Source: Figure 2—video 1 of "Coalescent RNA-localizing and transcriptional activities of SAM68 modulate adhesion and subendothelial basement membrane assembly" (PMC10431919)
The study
The authors work with primary human umbilical vein endothelial cells (HUVECs) and ask what SAM68, an RNA-binding protein reported in integrin adhesion complexes, does in the interaction of these cells with their extracellular matrix.

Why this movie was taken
It is the live-imaging companion to stainings of fixed, untransfected cells at early times after plating. Cells were transduced with a lentiviral vector encoding both eGFP fused to the N-terminus of SAM68 (green in the merge) and LifeAct-Ruby, a live marker of actin (magenta in the merge). No SAM68 depletion is mentioned for this movie. Panels, left to right: LifeAct-Ruby (grey), eGFP-SAM68 (grey), merge. Imaging was in TIRF mode, which favours signal close to the coverslip, on a spinning disk microscope with a ×100 objective, streamed at 100 ms. The cell is spreading on fibronectin (10 µg/ml); the caption says 10–15 min after attachment, the main text 20–45 min. The printed clock runs from 0.8 to 27.8 s in the usable frames. Scale bar 10 µm.

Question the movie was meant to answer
Where is SAM68 near the basal surface of a spreading cell relative to actin, and how does its signal behave over time?

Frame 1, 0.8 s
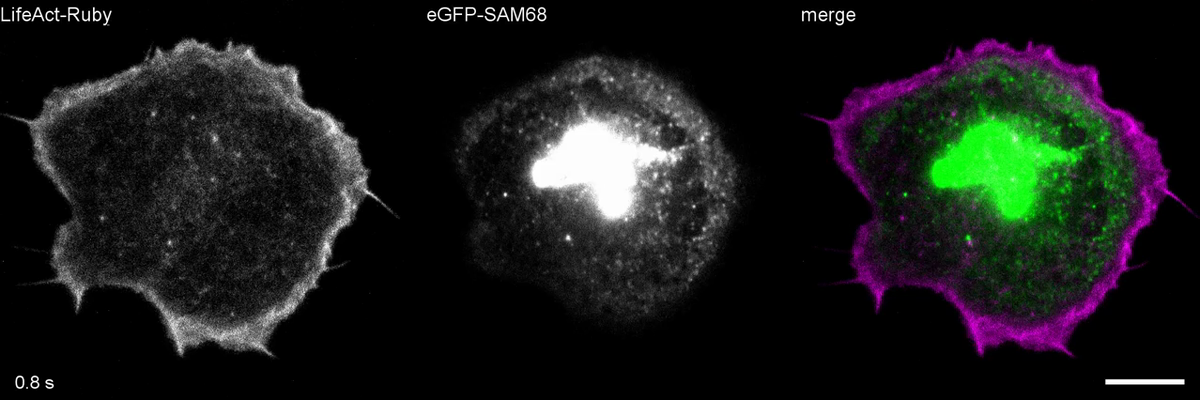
This endothelial cell is spreading on fibronectin. In adherent cells generally, integrins bind the matrix and signal through Src and FAK to Rac and Arp2/3, whose branched actin pushes the margin outward. SAM68 is a mainly nuclear RNA-binding protein and Src substrate that regulates splicing, but a cytoplasmic pool has been reported near adhesion complexes. The movie asks whether that pool reaches the basal surface, where it lies relative to actin, and whether it is stable or transient.

The cell is already broadly spread, roughly 40 µm across, with LifeAct concentrated in a ruffled peripheral band bearing a few thin spikes, either filopodia or retraction fibres. It has no obvious stress fibres, only scattered actin puncta, which fits early spreading before contractile bundles mature.

Most eGFP-SAM68 sits in a saturated, lobed central mass, probably the nucleus with some perinuclear protein; such intense signal can show even in TIRF. Outside it, SAM68 forms puncta and a diffuse arc just inside the actin band, stronger along one side of the cell. The outermost actin rim contains little SAM68. Dark patches may be organelles that exclude it. The puncta could be RNA-protein granules, adhesion-associated clusters or overexpression aggregates; without an adhesion or RNA marker, one frame cannot separate these.

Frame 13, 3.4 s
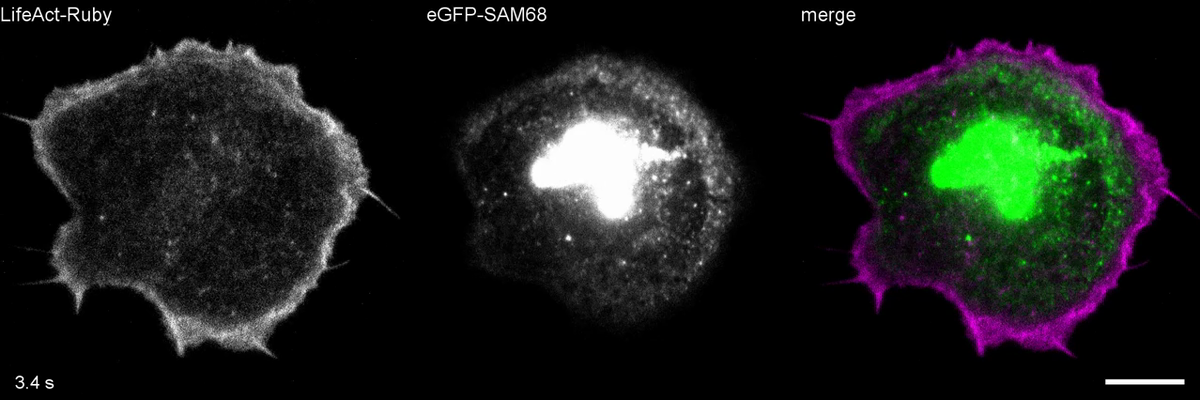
The SAM68 pool near the basal surface rearranges over seconds, while the actin margin barely changes. LifeAct shows the same ruffles and spikes at both times, as expected: lamellipodia generally advance only a few micrometres per minute, too little to register in 2.6 s. The ventral LifeAct foci are less constant. One beneath the central mass and one beside the large SAM68 punctum lose about 40% of their contrast between 1.0 and 3.4 s, so some are probably short-lived actin assemblies.

About four in five distinct SAM68 puncta keep their place from 0.8 to 1.0 s, but only about half have a match at 3.4 s, when one in five would match by chance. Most are therefore probably small cytoplasmic particles that diffuse slowly or are held briefly, then move away or leave the thin TIRF layer. On the SAM68-poor side, the large punctum beside an actin focus and the brighter spot stay put, while that spot's fainter partner shifts about 0.6 µm, so whole-cell movement cannot explain the change.

The arc itself persists inside the actin band even as its puncta change, suggesting a maintained zone with mobile contents. This argues against most puncta being stable components of adhesions, but not against short visits to them.

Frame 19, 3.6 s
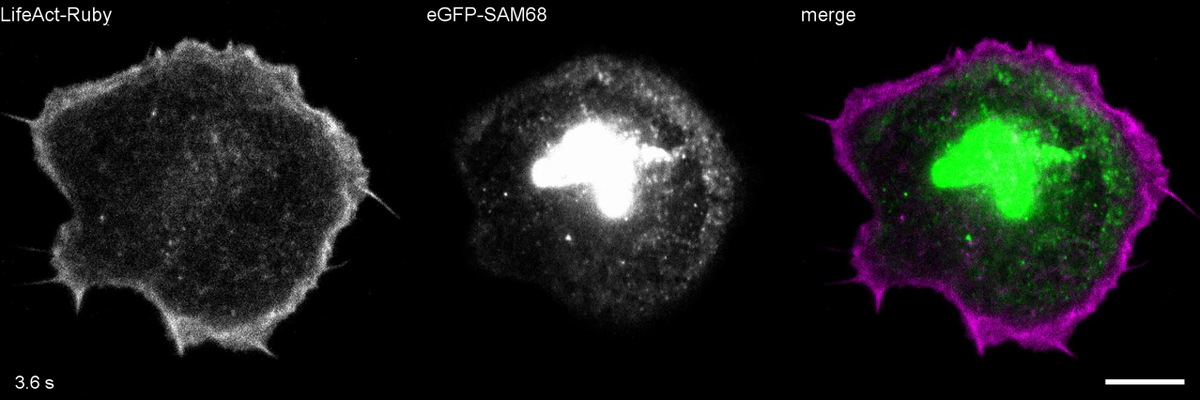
Within 0.2 s, most of the distinct SAM68 particles near the basal surface stay where they are, so the reshuffling seen over seconds is slower than this interval. About three in four keep their position to within about 0.3 µm, against one in five expected by chance. They include the large bright punctum below the central mass, a small one touching that mass and one isolated in the SAM68-poor gap inside the arc, which shows that steady puncta are not confined to the SAM68-poor side.

The rest, mainly in the arc and beside the central mass, shift, vanish or cannot be matched. Free diffusion at roughly 0.1–1 µm²/s would carry a particle about 0.3–0.9 µm in this time or out of the TIRF layer, so slow diffusion alone could explain much of both behaviours, and no motor or assembly process is needed. SAM68 signal outside the central mass also falls by about an eighth in this frame, an imaging flicker that probably accounts for part of the dimming, including some of that near the tip of the tapering extension.

The arc, dark patches and actin rim are unchanged, so the cell's spreading geometry is effectively frozen here.

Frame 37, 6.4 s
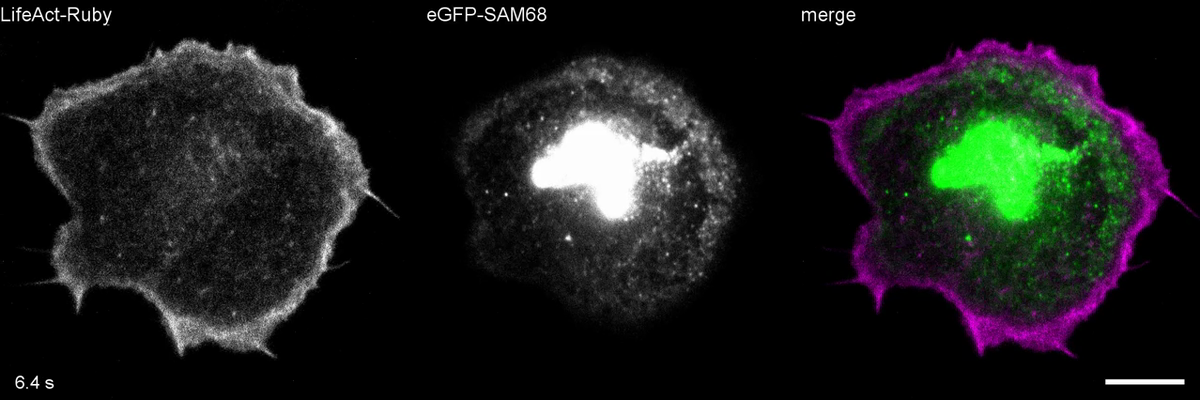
The basal SAM68 pool keeps turning over within a stable layout, and beside the central mass it briefly forms a linear structure. At 6.0 s SAM68 lies in a straight streak about 2–2.5 µm long between that mass and the dark gap; it is shorter at 6.2 s and resolves into two separate puncta by 6.4 s. Particles lined up along a membrane tubule or filament could do this, though chance alignment is possible.

The large punctum below the central mass and the brighter spot on the SAM68-poor side hold position over these 2.8 s, while that spot's fainter partner drifts about 0.4 µm. Free particles should have wandered a micrometre or more, so the first two are probably anchored to membrane, cytoskeleton or a large organelle, or are simply large aggregates. Small puncta in the arc are largely reshuffled, with no consistent inward or outward drift, which favours diffusion or brief binding over directed transport.

The tapering extension is still present, so its earlier dimming was not progressive loss. Several bright LifeAct foci also persist in place, though the one beneath the central mass keeps fading. They could be endocytic actin patches or small ventral actin foci. The actin margin and spikes show no measurable advance.

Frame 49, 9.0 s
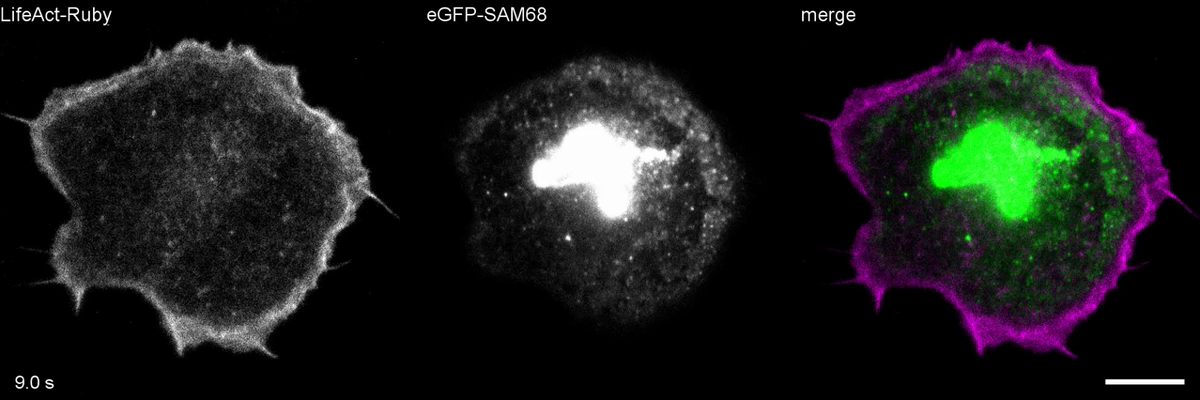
SAM68 near the basal surface continues to exchange around a few long-lived particles, and these are not all equally fixed. The punctum below the central mass, the small one touching it and the bright pair on the SAM68-poor side move less than 0.2 µm in 2.6 s, and a fainter spot between the central mass and the lower arc also holds position. The punctum in the dark gap inside the arc, by contrast, shifts about 0.6 µm toward the central mass. Near the lower arc, a punctum not evident at 6.4 s has appeared and stays put for at least 0.2 s. It may have been captured at the membrane or cytoskeleton, though slow movement into the TIRF layer would look the same.

Many other small puncta are again reshuffled. The arc and its dark gaps persist, so cell architecture probably constrains where this mobile pool can go.

The actin margin does not measurably advance. The brightest LifeAct focus persists without a matching SAM68 spot, but another at the upper edge of the central mass fades almost to background. Ventral actin foci therefore turn over too, at their own pace.

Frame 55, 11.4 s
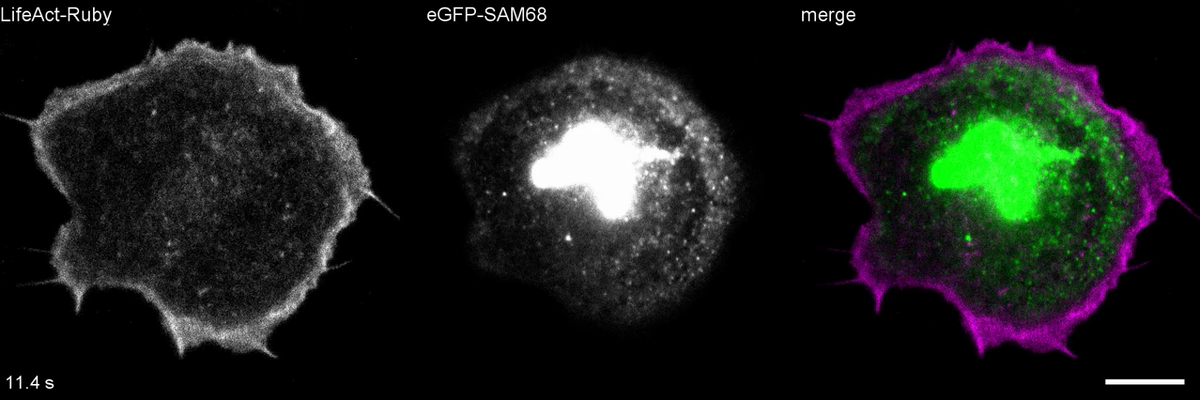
The basal SAM68 pool keeps exchanging, while part of its surroundings slowly remodels. The large punctum below the central mass and the small one touching that mass remain in place, and the brighter of the pair on the SAM68-poor side moves only about 0.2 µm. The punctum in the dark gap inside the arc moves about 0.3 µm, less than free diffusion would give, so its movement is probably slow or partly confined. By contrast, a distinct spot between the central mass and the lower arc is lost, and new puncta appear nearby. Some apparent pauses are therefore probably brief, though escape from the TIRF layer would look the same as unbinding.

The tapering extension is narrower and more continuous at its tip, and the dark areas beside it have changed outline slightly. This suggests a deformable perinuclear region among moving organelles rather than a fixed barrier, although larger patches of the arc persist.

The actin margin shows no clear advance, and the brightest LifeAct focus again lacks a SAM68 counterpart. A LifeAct focus on the SAM68-poor side, one of the brightest at 3.6 s, has now sunk almost to background without moving. Loss in place fits disassembly of a ventral actin patch, although departure from the TIRF layer is possible.

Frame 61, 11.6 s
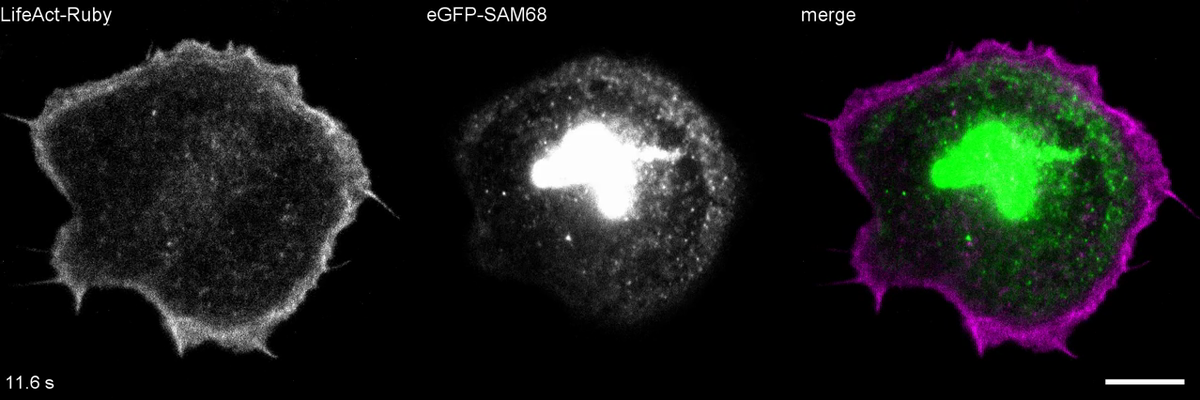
SAM68's near-basal particles again mostly hold position over 0.2 s. Several small puncta above and beside the central mass, plus a bright one in the outer arc, keep their positions to within about 0.1–0.2 µm, as do the large punctum below the mass and the spot in the dark gap. Nearly four in five distinct puncta have a match within about 0.3 µm, several times the chance level. Free diffusion near 1 µm²/s would scatter them farther, but diffusion near 0.1 µm²/s would leave most of them within this range. The match therefore shows slow movement, and does not by itself show binding or caging.

Other spots change just as fast. A bright punctum near the lower arc is lost from its position, and a streak in the upper arc breaks up. Together this fits slowly diffusing particles mixed with faster ones or with departures from the TIRF layer, although what limits the slow ones cannot be identified. The actin margin and its brightest focus show no measurable change.

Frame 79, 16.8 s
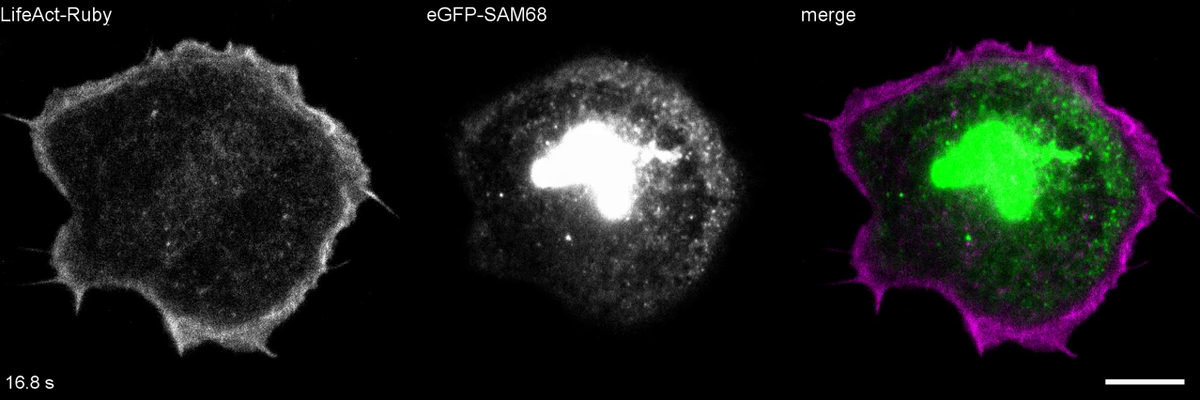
SAM68's longer-lived particles differ in mobility, and the perinuclear zone keeps remodelling around them. The punctum below the central mass and the small one touching it stay fixed over 5.2 s. The brighter spot on the SAM68-poor side moves about 0.4 µm away from the central mass by 14.2 s and remains there. The dark-gap punctum, if it is the same particle, moves about 1 µm along the gap, mostly before 14.2 s. Slow diffusion or a moving attachment fits both better than a fixed anchor. Most small puncta in the arc are again reshuffled.

The dark patch above the tapering extension becomes a more compact, sharper oval, about a quarter smaller, while the extension thickens and bulges beside it. A moving organelle or vacuole displacing SAM68-rich cytoplasm would probably do this.

The fixed punctum below the mass stays about 0.8 µm from a LifeAct focus that brightens to its peak at 14.2 s and then declines, without moving. The SAM68 punctum keeps its intensity meanwhile, so it does not follow the rise and fall of nearby actin. They may still share a local site, though they do not overlap and chance proximity remains possible. The actin margin shows no measurable advance.

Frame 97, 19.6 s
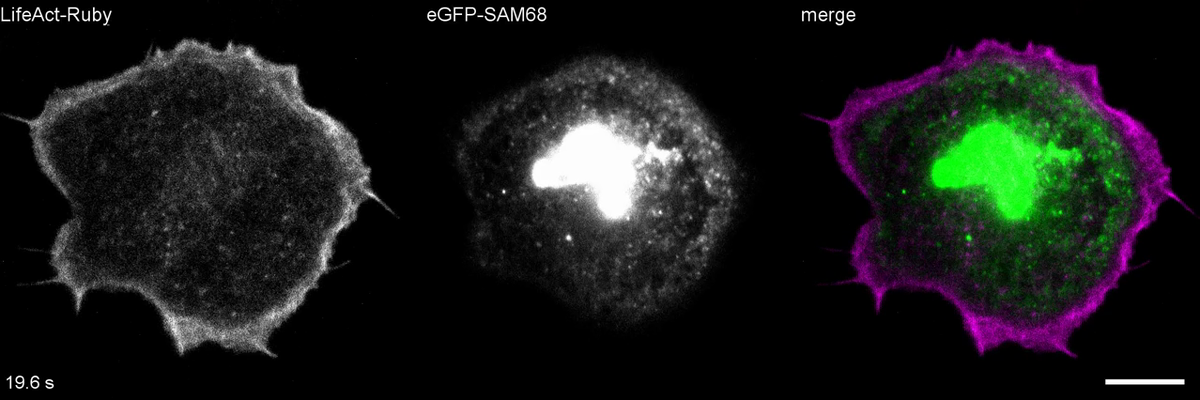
SAM68's longer-lived particles are held to differing degrees. The brighter spot on the SAM68-poor side, displaced outward by 14.2 s, sits about 0.4–0.5 µm closer to the central mass by 19.4 s and remains there at 19.6 s. The large punctum below the mass and the small one touching it do not shift, so whole-cell movement cannot explain this. A loose tether or a moving carrier probably can. Conversely, the dark-gap punctum stays put after its earlier drift, which suggests intermittent confinement.

Smaller particles keep exchanging: one above the tapering extension brightens within 0.2 s and is gone by 19.4 s, while another becomes conspicuous beside the lower central mass and holds briefly.

The extension becomes more broken, while the dark gap below it lengthens. The oval above persists but shrinks further and is slightly less dark inside, so SAM68-containing cytoplasm is probably closing in on it or sliding beneath it. This fits continued movement of organelles through that cytoplasm.

The actin margin does not measurably advance. Beside the large SAM68 punctum, the original LifeAct focus dims, while a weaker one remains visible on the opposite side, toward the central mass. The brightest ventral focus still has no matching SAM68 punctum.

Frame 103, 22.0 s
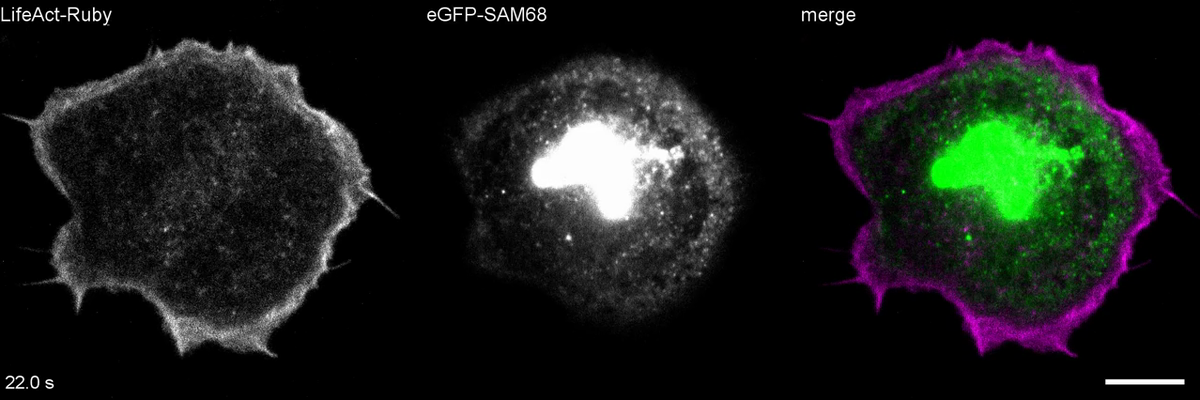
Ventral actin switches sides around a SAM68 particle that does not move. Between 19.6 and 22.0 s the LifeAct focus on the outer side of the large punctum loses almost half its contrast, while the one toward the central mass, about 1.1 µm away, nearly doubles. The brightest ventral focus elsewhere also drops by more than a third. In place growth and loss over seconds fit short-lived branched-actin patches; in fibroblasts LifeAct gathers at endocytic sites around vesicle scission (PMC3062526), but no endocytic marker is present here.

The conspicuous SAM68 punctum beside the lower central mass has a match within about 0.3 µm after 2.4 s, so it is probably bound or caged for seconds. The dark-gap punctum also moves little, extending its pause. The punctum touching the mass and the brighter spot on the SAM68-poor side hold position, whereas most small puncta in the arc are again reshuffled.

The tapering extension, broken at 19.6 s, rejoins the central mass without clearly lengthening. Its tip now outlines a dimmer centre about 1–2 µm across, and the dark oval above shrinks. SAM68-rich cytoplasm probably flows around moving vesicles or vacuoles, although a membrane marker would be needed to show this. The actin margin does not measurably advance.

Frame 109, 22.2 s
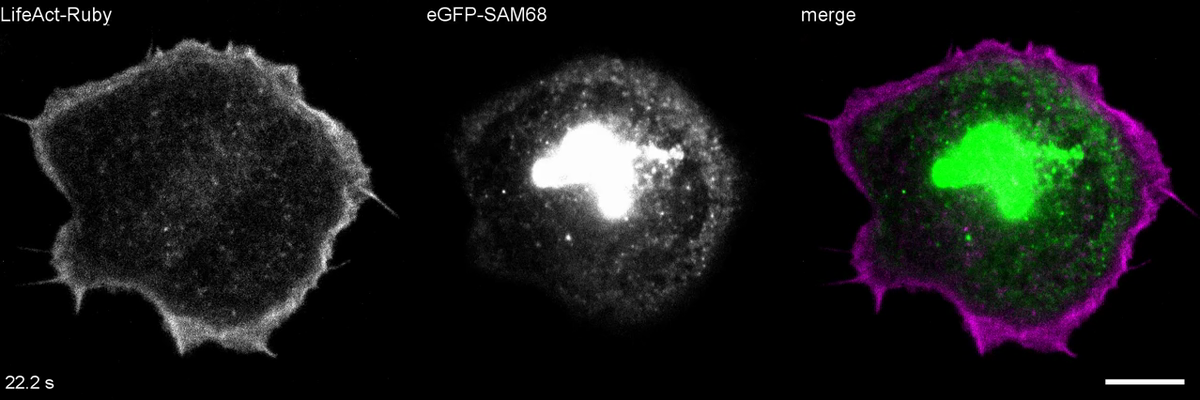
SAM68's particles near the basal surface mostly hold position over this 0.2 s, well beyond the few long-lived puncta. Several spots above the central mass, others between it and the dark gap, and one at the arc's inner edge match to within about 0.2 µm, as do the large punctum below the mass and the one touching it. More than four in five distinct puncta have a match within about 0.3 µm, against one in five by chance. Diffusion near 1 µm²/s would scatter them farther, but at about 0.1 µm²/s most would still be found this close, so these are slowly diffusing, bound or caged. That does not identify an anchor, and they need not stay for seconds.

Exchange continues alongside: a bright spot in the upper arc and the curved streak beside it lose their definition, through movement, exit from the TIRF layer or noise.

The tapering extension thins where it joins the central mass but keeps its tip, so the rejoining at 22.0 s was probably fluctuation rather than lasting repair. The actin margin shows no measurable change.

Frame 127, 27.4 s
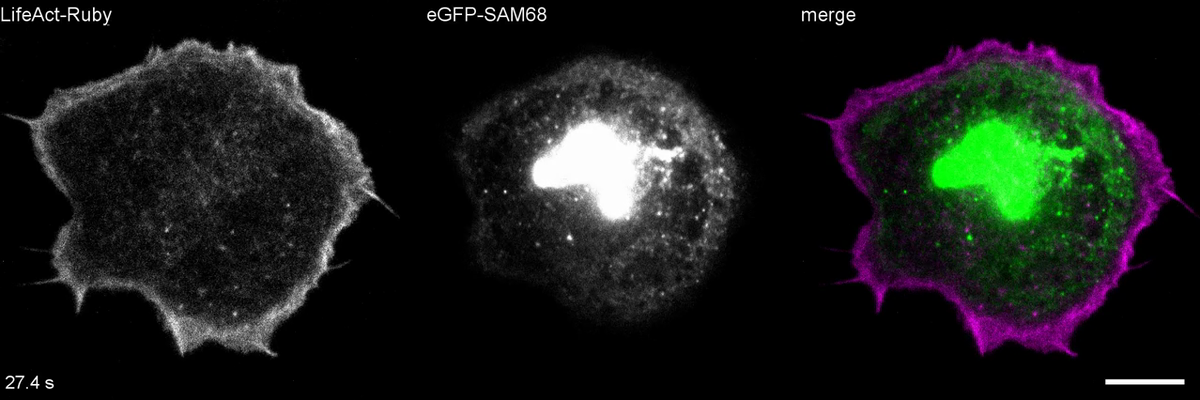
The longer-lived SAM68 particles remain held to differing degrees as cytoplasm and ventral actin rearrange around them. The large punctum below the central mass, a fainter neighbour and the spot touching the mass stay within about 0.2 µm over 5.2 s. The dark-gap punctum, if it is the same particle, holds until 25.0 s and then moves about 0.6 µm outward, so its long pause was not permanent anchoring; a moving organelle or intermittent confinement could explain this. The conspicuous punctum beside the lower central mass shifts about 0.5 µm by 24.8 s and then stays to 27.4 s, while most spots in the arc are reshuffled.

The LifeAct focus on the outer side of the large SAM68 punctum is lost by 24.8 s. The one toward the central mass stays bright and another strengthens near the cell margin. The punctum's persistence therefore does not depend on the focus first seen beside it.

The tapering extension is broken at 24.8–25.0 s, then continuous but thinner, with a smaller dark oval above it, now edged by bright SAM68 puncta, and a rounder dark area below its tip. SAM68-rich cytoplasm is probably being squeezed between moving organelles or vacuoles. The actin margin does not measurably advance, so this remodelling needs no edge advance.

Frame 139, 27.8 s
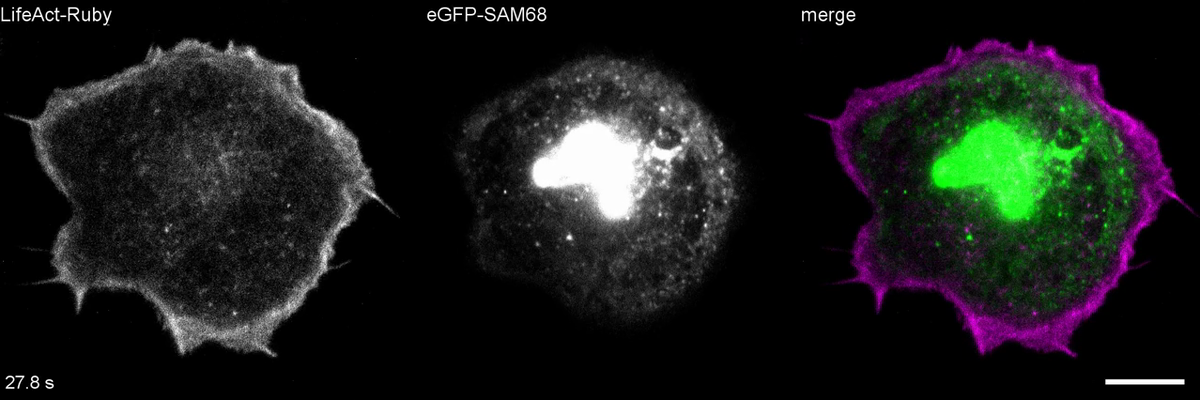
SAM68-containing cytoplasm wraps further around the SAM68-poor compartment beside the central mass. The flat tip of the extension is a cup by 27.6 s, and with bright SAM68 patches on either side it outlines a rounded body roughly 2.5–3 µm across; this form persists at 27.8 s. The body is not a new arrival: it occupies the site of the dark patch seen since 0.8 s, and what changes is that the surrounding SAM68 brightens while signal also appears inside the outline. A vacuole, macropinosome or other large vesicle that shrinks or lifts from the basal membrane would probably do this, letting SAM68-rich cytoplasm close around and beneath it, although SAM68 on its surface would look similar. The dark gap below the tip does not fill in, so the change is local.

The large punctum below the mass and the brighter spot on the SAM68-poor side stay put, whereas that spot's fainter partner dims by 27.8 s and many arc puncta change again. The LifeAct margin and main ventral foci do not move in this brief interval. Over the movie, basal SAM68 stays mostly inside the actin rim, with rapid exchange in the arc and longer-lived particles mainly on the SAM68-poor side; their link to adhesions remains untested here.

